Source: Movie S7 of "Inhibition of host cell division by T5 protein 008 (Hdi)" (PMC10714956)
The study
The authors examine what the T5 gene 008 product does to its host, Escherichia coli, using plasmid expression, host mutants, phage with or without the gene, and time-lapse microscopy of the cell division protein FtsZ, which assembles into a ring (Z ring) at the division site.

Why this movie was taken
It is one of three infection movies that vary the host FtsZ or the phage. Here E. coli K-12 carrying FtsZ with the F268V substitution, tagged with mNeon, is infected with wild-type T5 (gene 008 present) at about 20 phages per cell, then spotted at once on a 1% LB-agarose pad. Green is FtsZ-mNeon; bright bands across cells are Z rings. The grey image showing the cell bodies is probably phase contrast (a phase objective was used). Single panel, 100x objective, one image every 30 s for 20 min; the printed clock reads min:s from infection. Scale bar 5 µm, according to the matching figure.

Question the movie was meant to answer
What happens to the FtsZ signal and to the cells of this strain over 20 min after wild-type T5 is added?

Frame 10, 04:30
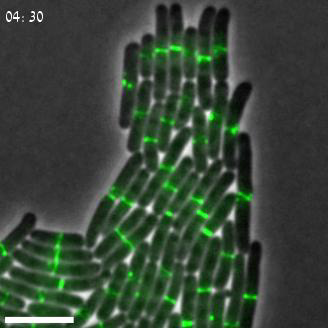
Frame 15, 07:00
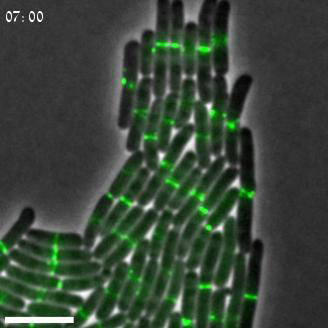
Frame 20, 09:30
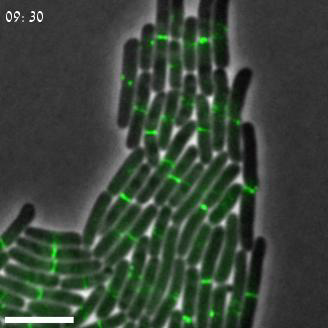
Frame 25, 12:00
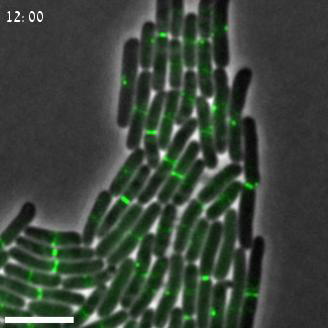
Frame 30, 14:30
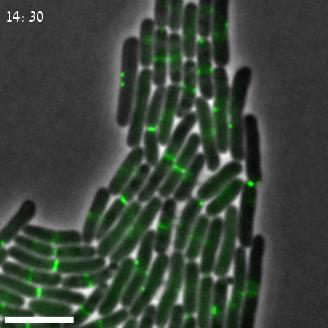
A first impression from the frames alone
Two touching cells are lost together within one 30 s interval, about 10 min after phage addition. Seen: both rods are dark and intact at 09:30 and are pale, granular gaps at 10:00. No other loss this clear occurs in the movie. Established: T5 normally lyses its host much later than this. Inference: random damage from about 20 phages per cell would not readily strike two touching cells in the same 30 s. The cells may be incompletely separated sisters sharing an envelope, one rupture may have damaged the other mechanically or chemically, or both may have met a local clump of phage.

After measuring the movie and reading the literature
Two touching bacteria vanish together minutes after infection
In one movie, about ten minutes after bacteria were mixed with phage T5, two rods touching end to end emptied or left the image within the same 30 seconds; they probably burst, but neither the cause nor any link between them was tested.

What cannot be tested comes first: the movie has no permeability dye, labelled phage, second focal plane or matched uninfected control. Cause and linkage therefore remain inference, and the event is one pair of cells in one of four movies.

T5 normally dissolves its host well after the first ten minutes (established knowledge), so a cell emptying at 10 min is unexpected. Here two do so. At 09:30 two rods lying end to end are dark and green; at 10:00 both are pale tracks. Phase signal rises about 4.4-fold along one and 3.4-fold along the other, and FtsZ-mNeon falls from 28 to 5 and 7 units. This persists. A search for sudden losses ranks these two rods first; the next hit is cells sliding. A deeper focus shift at frame 26 causes nothing comparable.

Did they burst or were they squeezed upwards? I favour bursting, about 75-80%. Green falls around the rods as well as in them, by 12-13% against 1.5-6% in distant cells, whereas displaced cells should leave a glow. T4 and T7 ghosts look similar (PMC8289217). Against this, the lower rod had a pale end long before, possibly tilted; the grey residue loses its contrast by frame 28 and may be partly halo; and there was no known extruded cell to calibrate the test. Crowded E. coli do buckle (PMC4208374).

The idea of half-separated sisters is weakened, not excluded. A bright cleft separates the rods and the upper one has its own Z ring, but the cleft dims before the loss. The rings faded shortly before, yet about half of ten local rings faded too, so this is no death signal.

A local phage clump, injury from the first rupture, a hidden connection, handling damage and coincidence all remain. About six other neighbours touching the rods survived, which speaks against spread by simple contact. Thirty-second spacing hides which rod went first.

No such loss was found in the two other infection movies or in sampled frames of an uninfected one, each a single field; the detector is noisy in the last. The paper discusses only Z-ring loss and prints this field at 10 min without comment.

This is a real, unremarked, single instance of a known kind of event. Many fields at several phage doses, with a permeability dye, z-stacks and uninfected pads, would show whether early losses cluster.

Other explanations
1. Cells squeezed out of plane (about 20%). For: crowded centre, pale blurred cell parts nearby and at F's own lower end before the loss; buckling of E. coli monolayers is published (PMC4208374). Against: no gain of blurred green, no overlapping dark cell seen, whole rods gone at once. No z-stack.
2. Focus, splice or registration artefact (under 3%). Against: local and persistent; the deeper defocus at f26 removes nothing comparable.
3. Half-separated sisters sharing an envelope (about 10-15%). Against: bright cleft, mid-cell ring in C. For: cleft contrast falls before the loss; a connection below resolution is possible; lineage before frame 1 is unknown.
4. Normal end-of-cycle T5 lysis (under 10%). Against: cells were spotted immediately after mixing, and T5 normally lyses later (established knowledge; no source opened gives the figure). For: true delay before frame 1 unstated.
5. Handling, pad or light damage (about 30%). For: field-wide focus shift a minute before. Against: no ghost seen in sampled frames of 60 min of S3, which is a different experiment at half the frame rate.
6. Coincidence of two independent losses (about 25-30%): n = 1.
Rivals 3-6 are not mutually exclusive.

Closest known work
Nearest opened: PMC8289217. T4 and T7 lyse E. coli suddenly in phase contrast, sometimes while still rods, leaving grey ghosts; none in buffer. Same: sudden loss leaving grey material. Differs: other phages, MOI 0.1; no paired loss in the passages read. Left as new: only one instance of two touching cells lost in the same 30 s at about 10 min with T5, cause unknown. PMC4208374 (opened): pressure-driven escape from an E. coli monolayer, the main rival. PMC9586334 (opened by keyword): T5 receptor binding and superinfection exclusion; no single-cell lysis timing found. PMC7969764 (abstract only): gradual T4 lysis of anchored cells. PMC3166277 (abstract only): lambda lysis-time variation. Lysis from without at high phage dose is background knowledge; searches 20 and 26 returned no direct T5 case.

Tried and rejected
Optical-flow detector timed out; replaced by a shift-and-maximum-filter detector run forward and in reverse, which finds this event but also reacts to sliding cells. Z-ring fading as a death signal: rings of C and perhaps F faded at f16-20, but by eye about 5 of 10 local rings vanished over f10-20, most in survivors. Focus as cause: rejected. Sudden pre-lysis paling: neither rod pales between f18 and f20, though F's lower end was pale throughout. Frame-27 gap: cells shifting. Eight searches returned no paper on paired early T5 lysis; two targeted buckling and latent period. Lineage could be followed back only to frame 1.

